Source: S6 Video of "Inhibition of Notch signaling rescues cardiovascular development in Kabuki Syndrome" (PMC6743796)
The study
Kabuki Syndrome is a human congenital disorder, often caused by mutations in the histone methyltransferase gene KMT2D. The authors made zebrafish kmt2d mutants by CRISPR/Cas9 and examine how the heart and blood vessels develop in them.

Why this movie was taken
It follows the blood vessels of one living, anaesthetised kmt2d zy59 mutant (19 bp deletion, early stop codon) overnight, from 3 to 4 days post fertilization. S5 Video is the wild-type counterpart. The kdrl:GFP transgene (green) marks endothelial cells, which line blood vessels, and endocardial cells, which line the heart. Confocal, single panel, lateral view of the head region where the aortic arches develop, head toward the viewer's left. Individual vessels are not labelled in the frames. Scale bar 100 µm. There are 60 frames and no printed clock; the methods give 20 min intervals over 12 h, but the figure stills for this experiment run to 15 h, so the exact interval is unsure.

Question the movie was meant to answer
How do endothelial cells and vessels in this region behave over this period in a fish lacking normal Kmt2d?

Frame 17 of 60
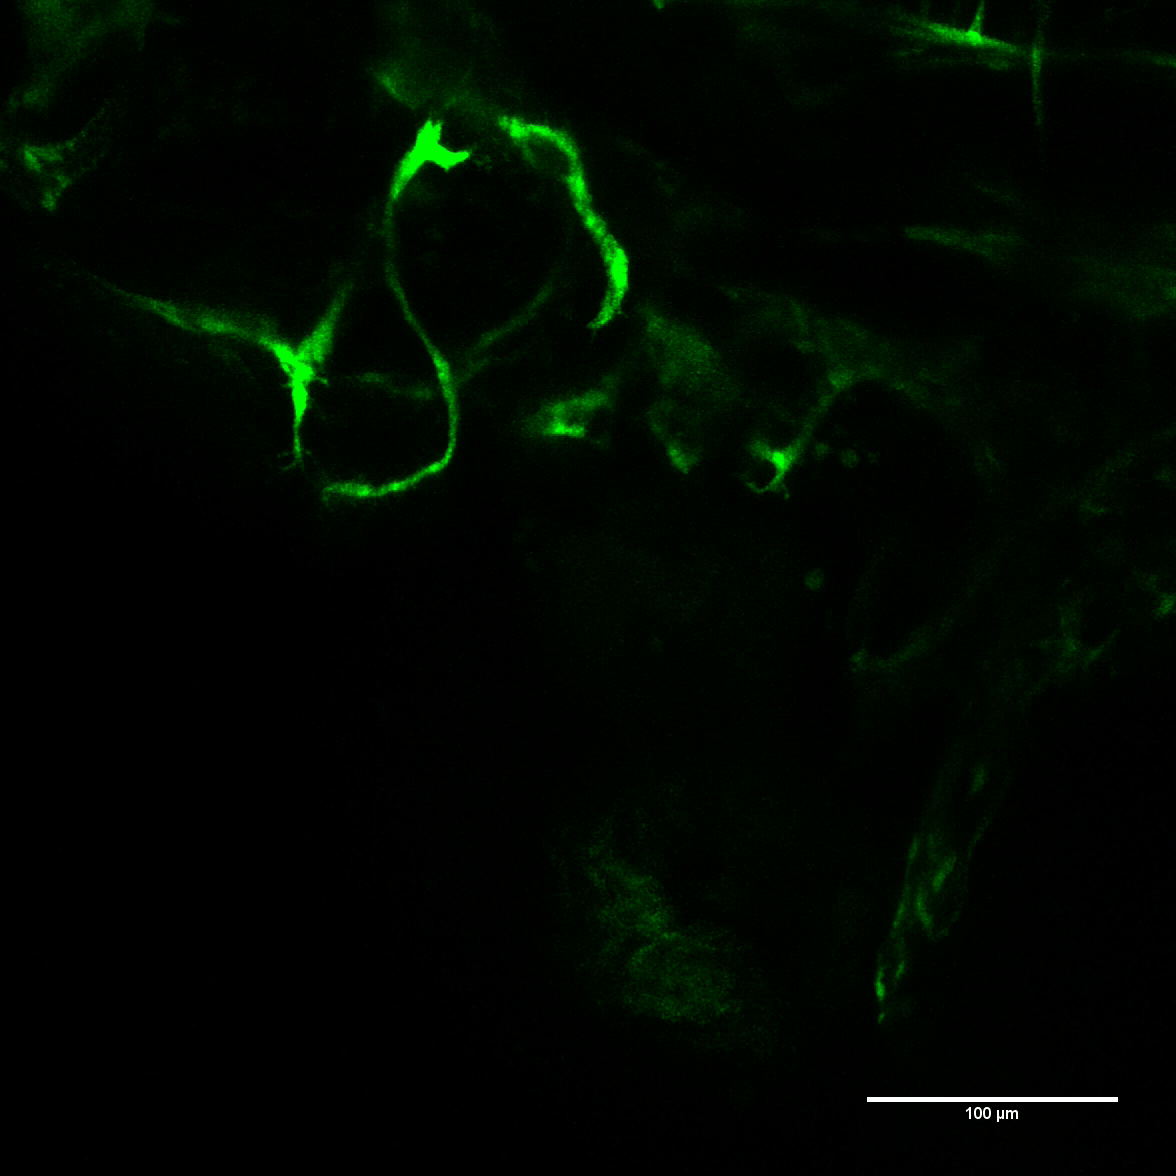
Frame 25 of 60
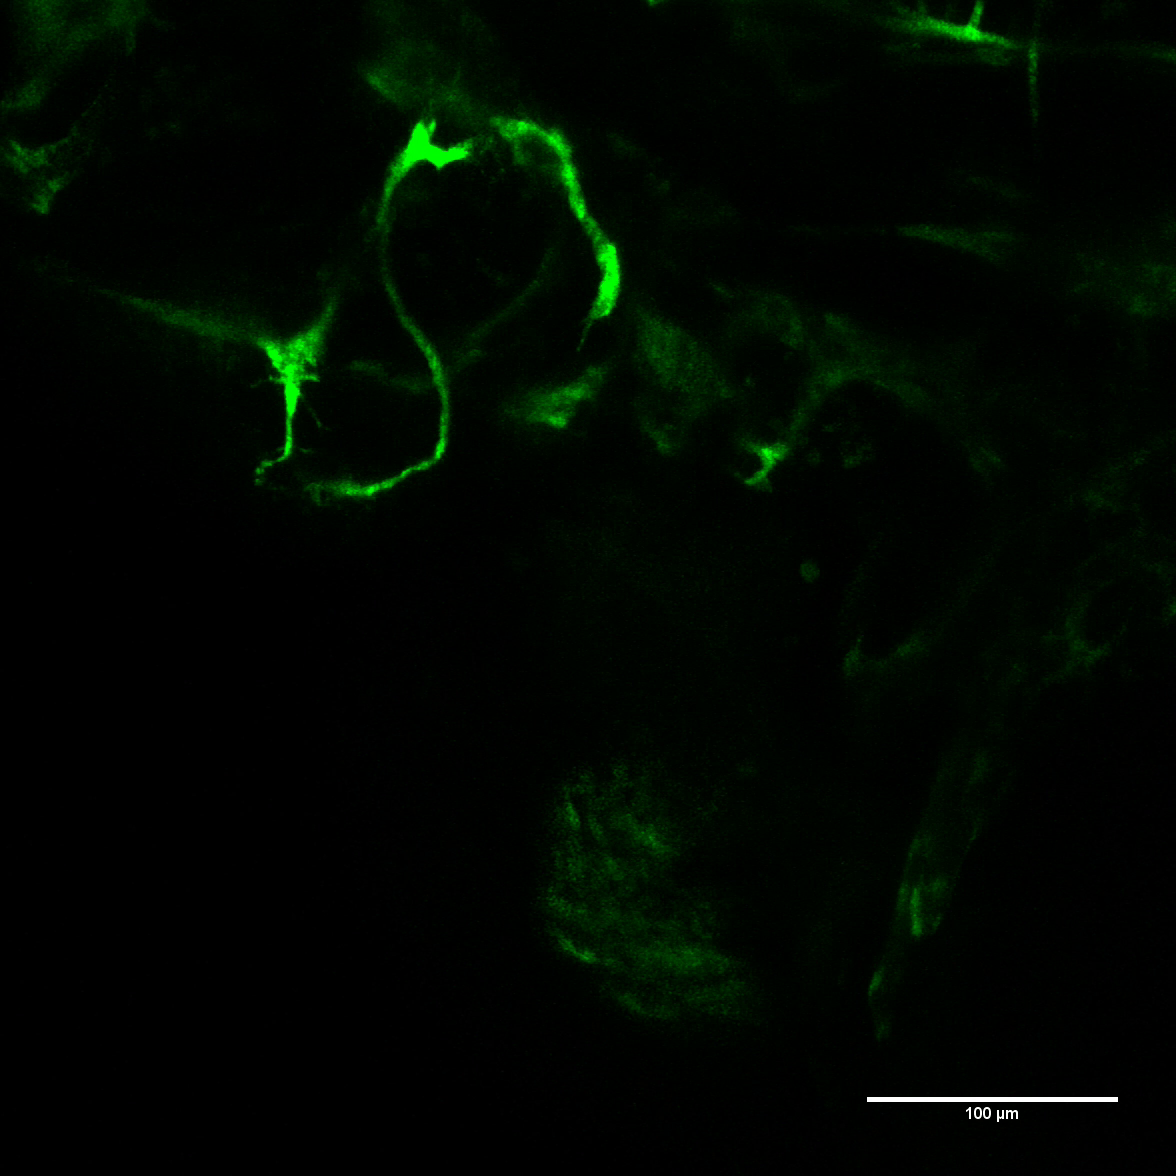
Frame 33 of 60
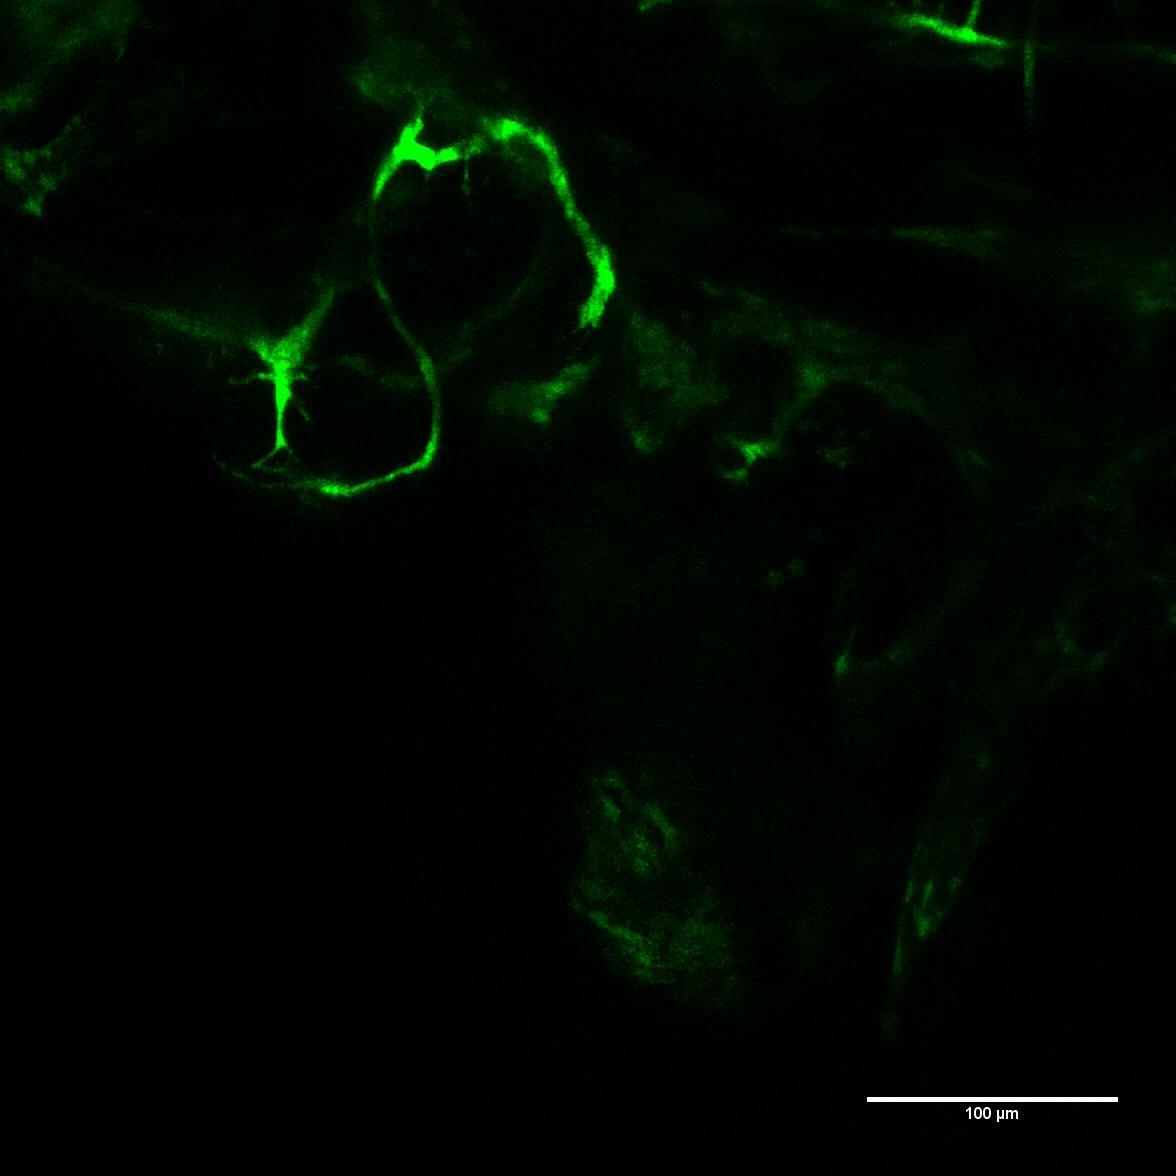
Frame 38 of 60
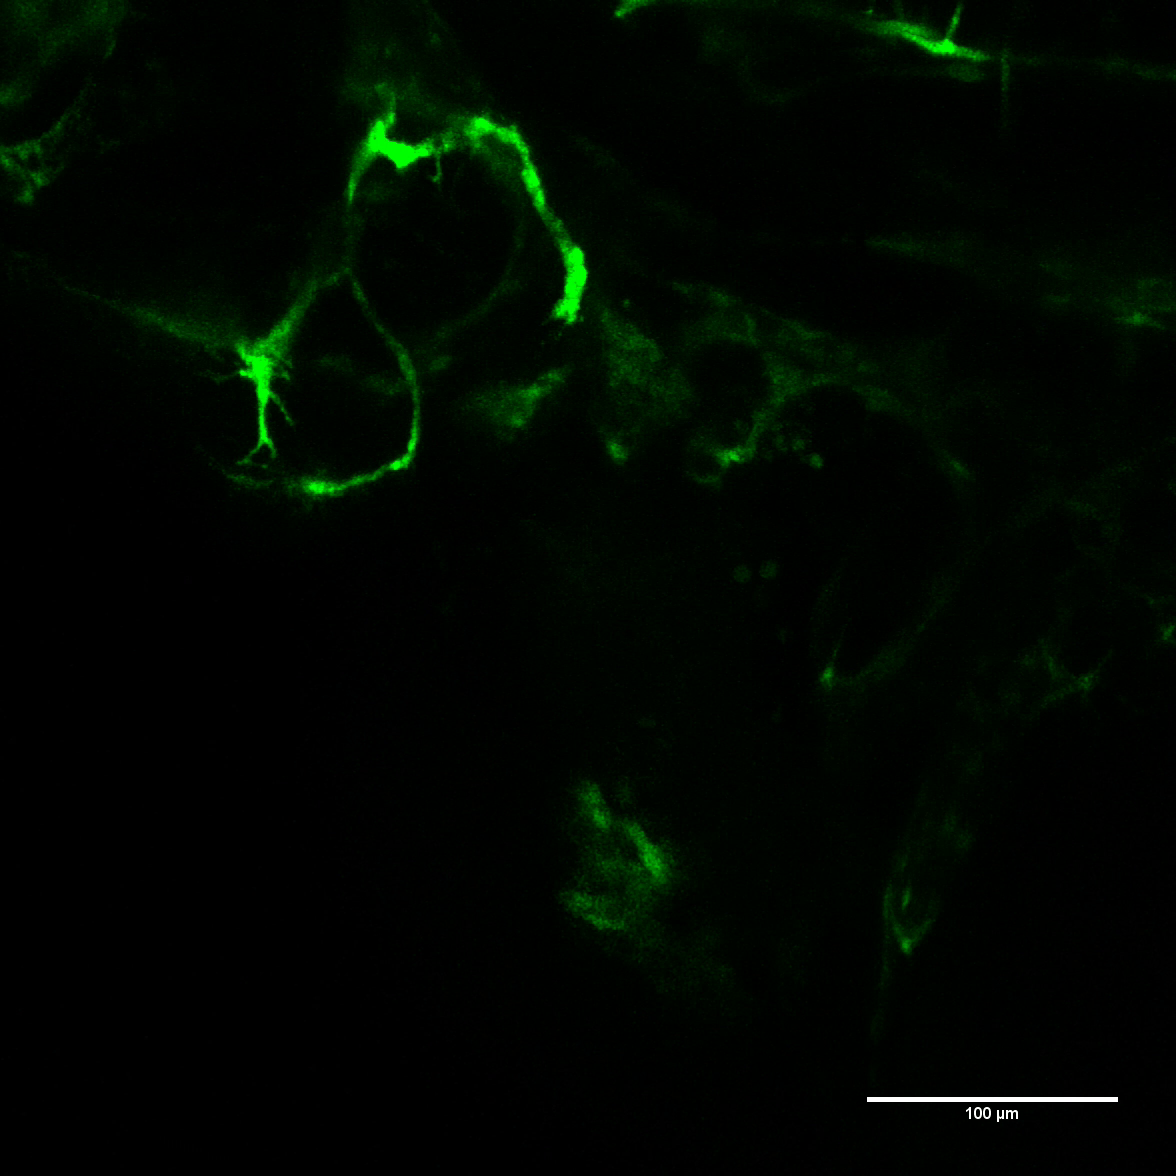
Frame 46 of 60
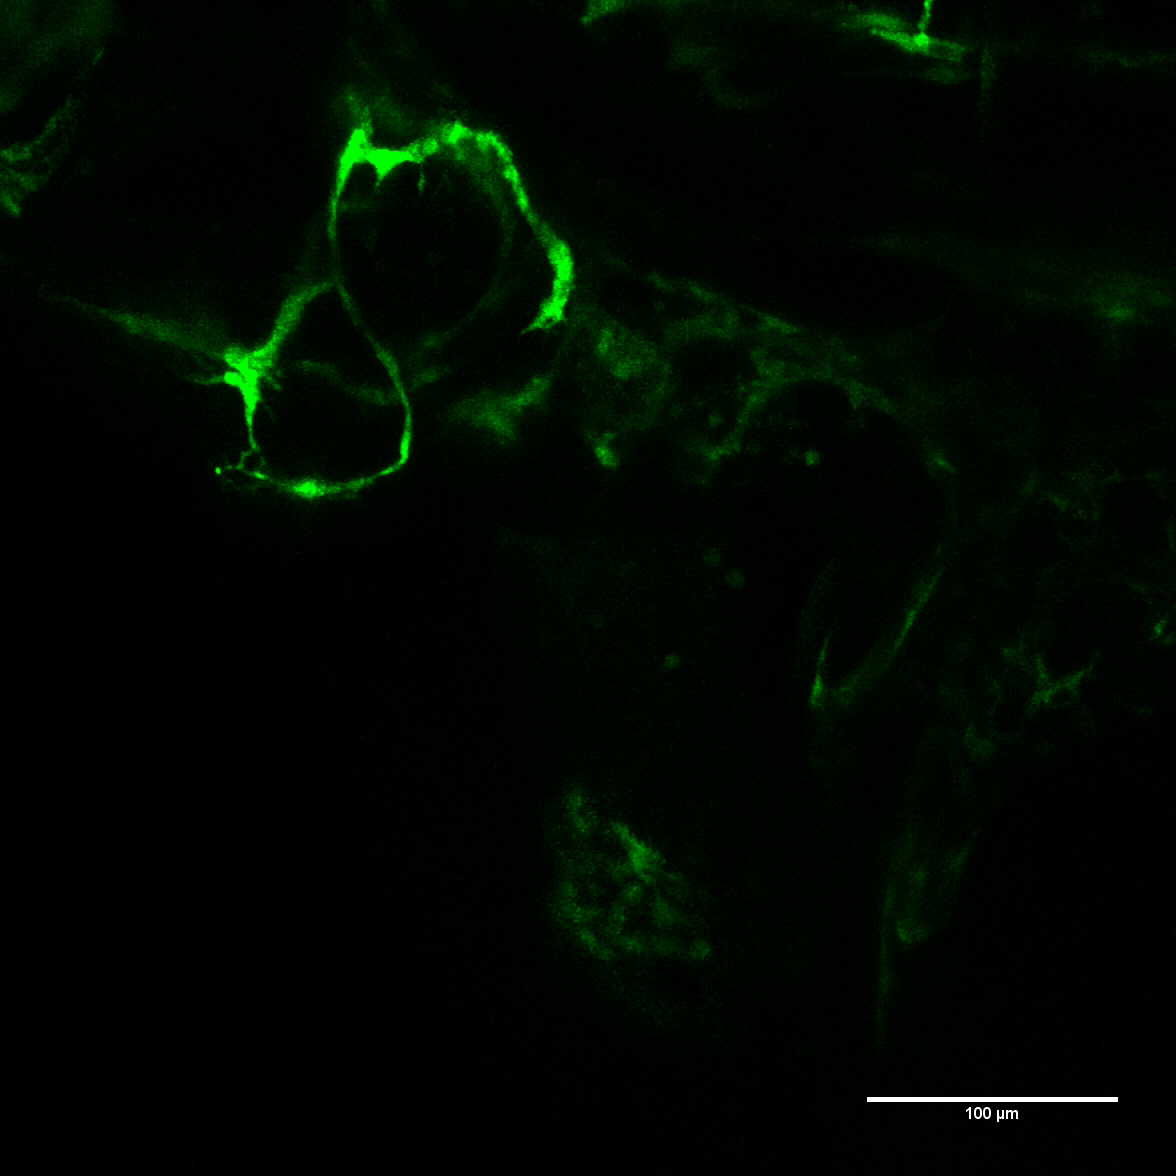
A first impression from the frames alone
Filopodial activity rises at several separate sites, around or after the change in endocardial pattern. Seen: early on, fine processes are few. From about frames 16-22 the headward branch point carries a tuft of lateral spikes. Frames 24-29 add a hooked ventral process, a long neighbour filopodium and fine processes in the dorsal gap, and both gaps are being bridged by frames 31-46. Established: flow generally promotes endothelial quiescence, and hypoxia can induce VEGF. Inference: a shared cue such as falling flow or local hypoxia may have reactivated tip behaviour across the network, rather than each tip acting alone. Local developmental timing, improved focus on the shallow vessels, or light exposure could give the same pattern.

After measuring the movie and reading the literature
Mutant vessels sprout, without one shared start
In one kmt2d mutant fish fine vessel filopodia increased at three of four sites, but all four were already active early and one did not increase, so the movie does not show that falling blood flow or low oxygen switched them on; the sprouting itself is already in the source paper.

The tests this idea needs most, measured flow or heart rate and a tissue-oxygen reading, cannot be run on this movie. The test that can be run, whether filopodia rise together, came out mixed: three of four sites rise and one does not, in one fish.

The stalk tip facing the ventral gap roughly doubles its fine processes between frames 1-20 and 26-45. The headward tuft also roughly doubles, climbing from about frame 28; my first measurement clipped its spikes and understated this. The dorsal fork rises weakly from about frame 26. The posterior, AA3-like tip does not rise: mean reach is 31 px in frames 1-15 and 25.5 px in frames 16-46, and its filopodium at frame 5 (19 um) nearly equals the striking one at frame 29 (21 um). So the observation holds for part of the network. Tuft and stalk tip adjoin, so the three rising sites may not be three independent cases.

None of the four sites was silent beforehand: processes are visible at each before frame 16. That argues for ongoing sprouting rather than reawakening from quiescence. Brightness falls during the ventral-gap rise, so gain does not explain it, though the recovery of brightness and drift may inflate later tuft counts.

The endocardial patch enlarges from about frame 19, and the rises follow by roughly 3-10 frames. That order fits the reader's idea, but single snapshots of a moving, drifting heart give no flow, and one coincidence in one fish cannot establish a cause.

In the only other 3 dpf mutant opened, dorsal-fork processes are present from the first frame with little change over ten hours. The one wild type has no comparable AA1/ORA filopodia by eye. The one DAPT-treated mutant lacks a comparable tuft but keeps some fine strands.

The source paper already describes long dynamic filopodia from AA1, ORA, AA3 and other regions of this movie and tests hypoxia: DMOG left AA1 and ORA unchanged in wild type and added no sprouts in mutants. Flow was not tested; blood aggregates at 6 dpf leave poor circulation open as a background cause. The nearest outside paper I opened links low flow plus svep1 loss to more tip cells in the trunk.

I conclude that this is the published ectopic sprouting, with a partial, loosely timed increase of untested cause. Filopodia counts in z-stacks with simultaneous flow measurement in several mutants would decide it.

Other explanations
1. Falling flow as trigger. For: 3 of 4 sites climb some 3-10 frames after the endocardial patch changes. Against: processes precede it at 4 of 4 sites, AA3 tip does not rise, and neither flow nor beat rate is measured. S3C heart rates are lower in mutants but do not fall from 3 to 4 dpf (other fish, no anaesthetic). About 10%; chronic poor flow as background cause is more plausible and untested.
2. Hypoxia as trigger. Against: DMOG did not alter AA1/ORA in wild type or add sprouts in mutants; ceiling in mutants not excluded. About 4%.
3. Focus, drift, brightness. Could inflate the late tuft and dorsal fork; cannot readily explain the ventral-gap rise during dimming. About 15% for part of the rise.
4. Local timing of separate sprouts approaching neighbours, coinciding by chance in one fish. Fits the different curves; about 50%, and compatible with the best explanation.
5. Normal development or light. Not seen in 1 of 1 imaged wild type; mutant-specific light sensitivity untested. About 5%.
Not mutually exclusive.

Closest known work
PMC6743796 (opened): same movie, multi-site filopodia and ectopic vessels, and the hypoxia idea tested. Left as new: only the per-site timing in one fish (3 of 4 rise, 1 does not).
PMC8977097 (passages opened): in zebrafish trunk, svep1 loss under tricaine-reduced flow raises Vegfa/Vegfr signalling and apln-positive tip cells and impairs anastomosis; related low-flow/tip-cell idea, different gene, bed and stage, and the tip change depended mainly on svep1 loss.
PMC4401640 and PMC6557217 (openings only): flow and vessel regression; filopodia meeting before anastomosis. Background only.

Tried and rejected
A check boxes misplaced: discarded. A check AA3 box cut off the tip and its tuft box clipped the upper spikes; the tuft was redone in a check, which changed my earlier reading from 'little rise' to a clear rise. A check picked the wrong body early on; replaced by a check, which does segment the visible frame-29 filopodium. S12 counts at lower thresholds mostly pick up background mesh. Wild type not counted because lumen walls would score as processes; wild-type and DAPT comparisons are by eye. S14 is not clean: fine strands lie at its anterior ventral end and near the third-arch tip. S5 also shows one thin short line on a posterior arch wall, not identified. Row-jaggedness of the heart patch is not a beat rate.

